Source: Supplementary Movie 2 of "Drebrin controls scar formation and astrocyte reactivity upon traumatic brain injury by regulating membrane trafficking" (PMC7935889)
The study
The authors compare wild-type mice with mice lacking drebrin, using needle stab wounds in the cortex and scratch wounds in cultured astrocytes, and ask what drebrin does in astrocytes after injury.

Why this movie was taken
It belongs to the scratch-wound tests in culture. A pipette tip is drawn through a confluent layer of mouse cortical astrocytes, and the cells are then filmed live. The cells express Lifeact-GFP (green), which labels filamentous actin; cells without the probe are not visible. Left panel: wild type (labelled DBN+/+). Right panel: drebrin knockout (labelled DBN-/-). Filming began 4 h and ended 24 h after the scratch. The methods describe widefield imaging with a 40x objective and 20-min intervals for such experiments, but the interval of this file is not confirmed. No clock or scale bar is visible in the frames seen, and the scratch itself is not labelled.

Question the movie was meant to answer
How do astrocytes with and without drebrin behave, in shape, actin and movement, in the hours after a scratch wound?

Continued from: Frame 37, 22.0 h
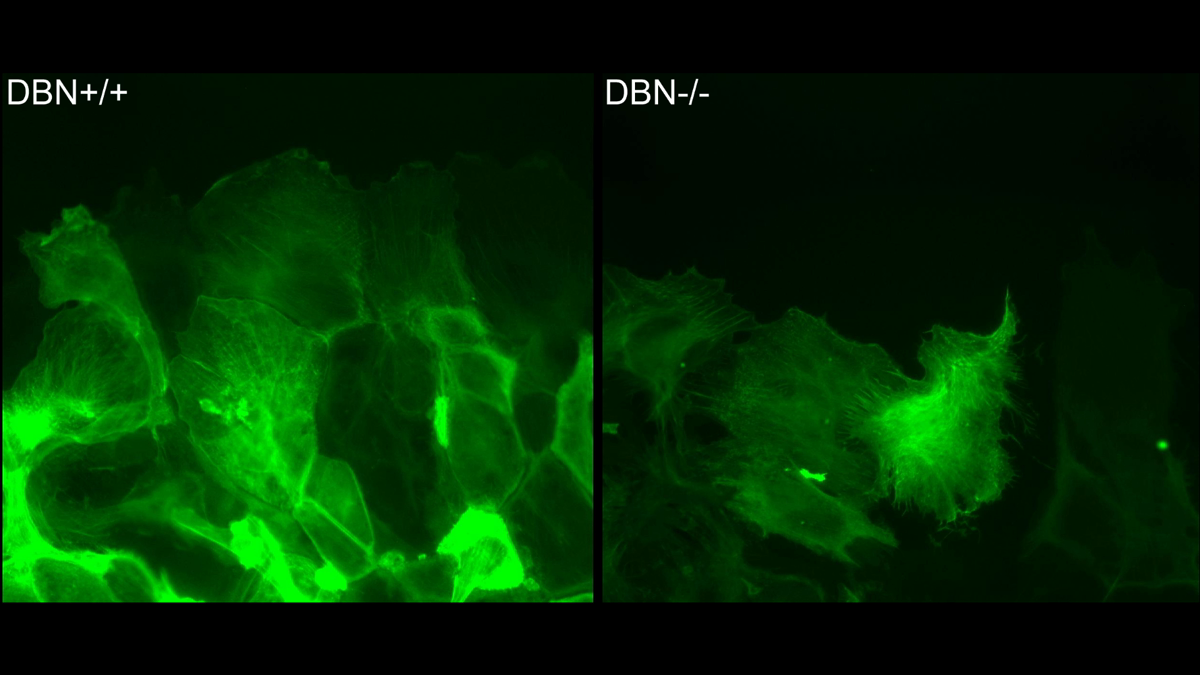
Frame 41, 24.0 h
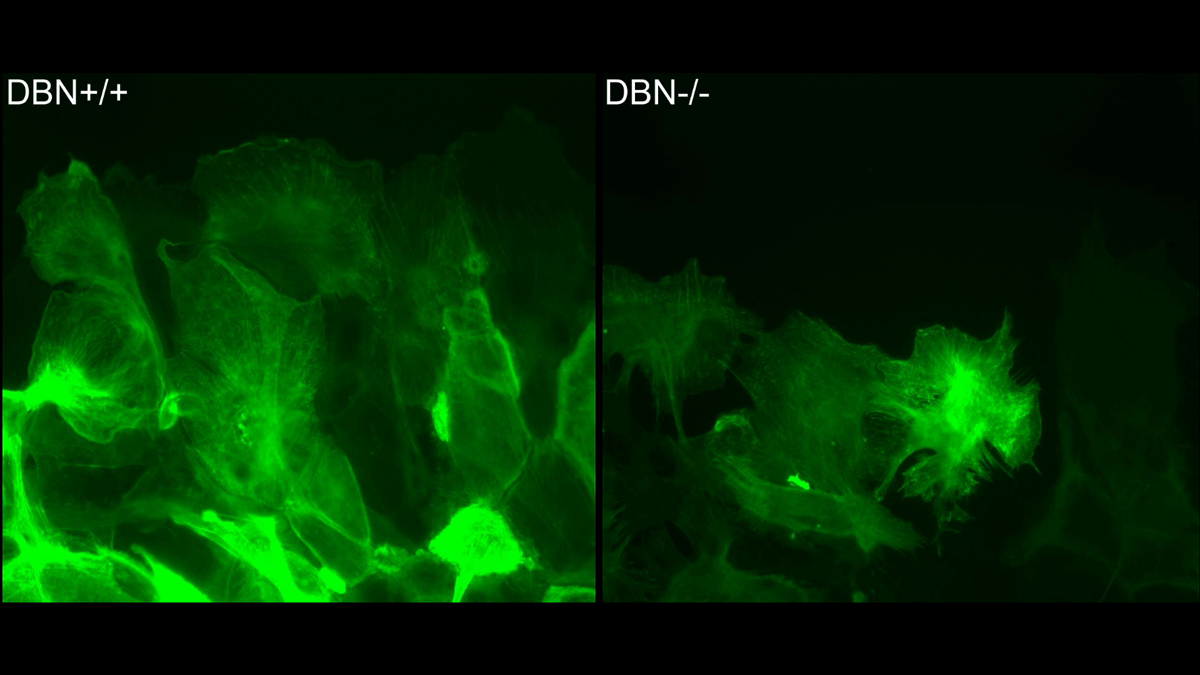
Wild-type border astrocytes end the movie still travelling. The leftmost cell, as its ruffled tip broadens into the gap, and the dim border cell at the opposite end of the front make the largest gains. The central cell edges forward while its rear boundary catches up by more than the front gains, so its body is probably translocating after the earlier stretch. The cell behind sends a pointed lamella into the cleft beside the leftmost cell; an F-actin ring behind its front at 23-23.5 h is gone by 24 h, like a circular dorsal ruffle. Part of its dense F-actin mass appears to move to the neighbouring sheet's edge, so the mass may have been partly a separate fragment.

The brightest knockout cell becomes multipolar: its pointed tip shortens, its rear fan shrinks around a notch, and an outer lobe grows. Fibres across its neighbour lengthen as its body shifts away, suggesting anchored adhesions under tension. The dim cell still edges ahead with pointed protrusions, while the middle and leftmost fronts gain little. These knockout astrocytes protrude and contract, but only some turn this into travel, and so few cells cannot prove a genotype effect.

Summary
A scratch frees one side of border astrocytes. Actin assembly pushes lamellae into the gap, while adhesions and, probably, actomyosin pull the body after them.

At 4-8.5 h both genotypes mostly remodelled their edges. Wild-type astrocytes merged fans into a shared front by 8.5 h and advanced together by 11 h. One compacted at 12.5 h and respread as two compartments by 15 h, probably a division. Neighbours kept the front going, and four wild-type fronts, including a dim cell at the far right, moved far into the gap by 24 h with second-row cells behind them.

Knockout astrocytes also built lamellae, spikes and actin bundles. The brightest cell's tip advanced until 13 h about as far as the wild-type central front, and its body followed. The tip then made almost no net gain to 24 h, although the rear kept moving up, and the cell became compact, then multipolar. The dim cell beside it advanced slowly throughout, faster after 17.5 h. The middle front gained a little, mainly at 12-15 h, and the leftmost almost nothing. A second-row cell rounded up at 17.5 h and flattened again by 19.5 h.

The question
The movie answers partly. Wild-type border astrocytes keep broad, often F-actin-rimmed lamellae and advance as a multi-row front; compare 4, 15 and 24 h. Knockout astrocytes still assemble F-actin, protrude, adhere and sometimes travel, so drebrin is essential for none of these. The two farthest-moving knockout fronts gained roughly half as much as the wild-type fronts over 20 h, if both panels share one magnification. For the brightest cell the shortfall arose after 13 h, as polarity changed repeatedly, which fits poorly maintained rather than absent outgrowth. One field per genotype, a handful of cells, unequal probe levels and invisible neighbours mean that a drebrin effect on shape or speed needs quantified replicates.

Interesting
1. A wild-type border cell probably divides, and a presumed daughter rejoins the front (12.5-20 h); a knockout second-row cell also rounds up and flattens within about two hours. Proliferation might supply leaders without breaking the advance. Moderate confidence for the wild-type division, low for the knockout; film with H2B-mCherry, then block mitosis.

2. A wild-type second-row cell extends a rimmed lamella across the central cell's territory (18-20 h), draws it back by 22 h and advances again by 24 h. Followers may crawl actively, as cryptic lamellipodia beneath the cell ahead do in epithelia (PMC8784505), rather than being dragged; widefield images cannot show which cell lies underneath. Moderate confidence that they protrude, low that this drives the sheet; use mosaic two-colour labelling, traction-force imaging, or Rac inhibition in followers only.

3. Among knockout cells, the brightest keeps pace early and then loses direction, while one of the dimmest advances more slowly but steadily. Loss of persistence could reflect missing filament stabilization by drebrin, but strong Lifeact expression alone made mesenchymal stem cells quasi-static and erratic (PMC6397297). Low confidence from so few cells, and thin cells also look dim; relate expression to speed and persistence across many cells, repeat with a membrane marker, and re-express drebrin.

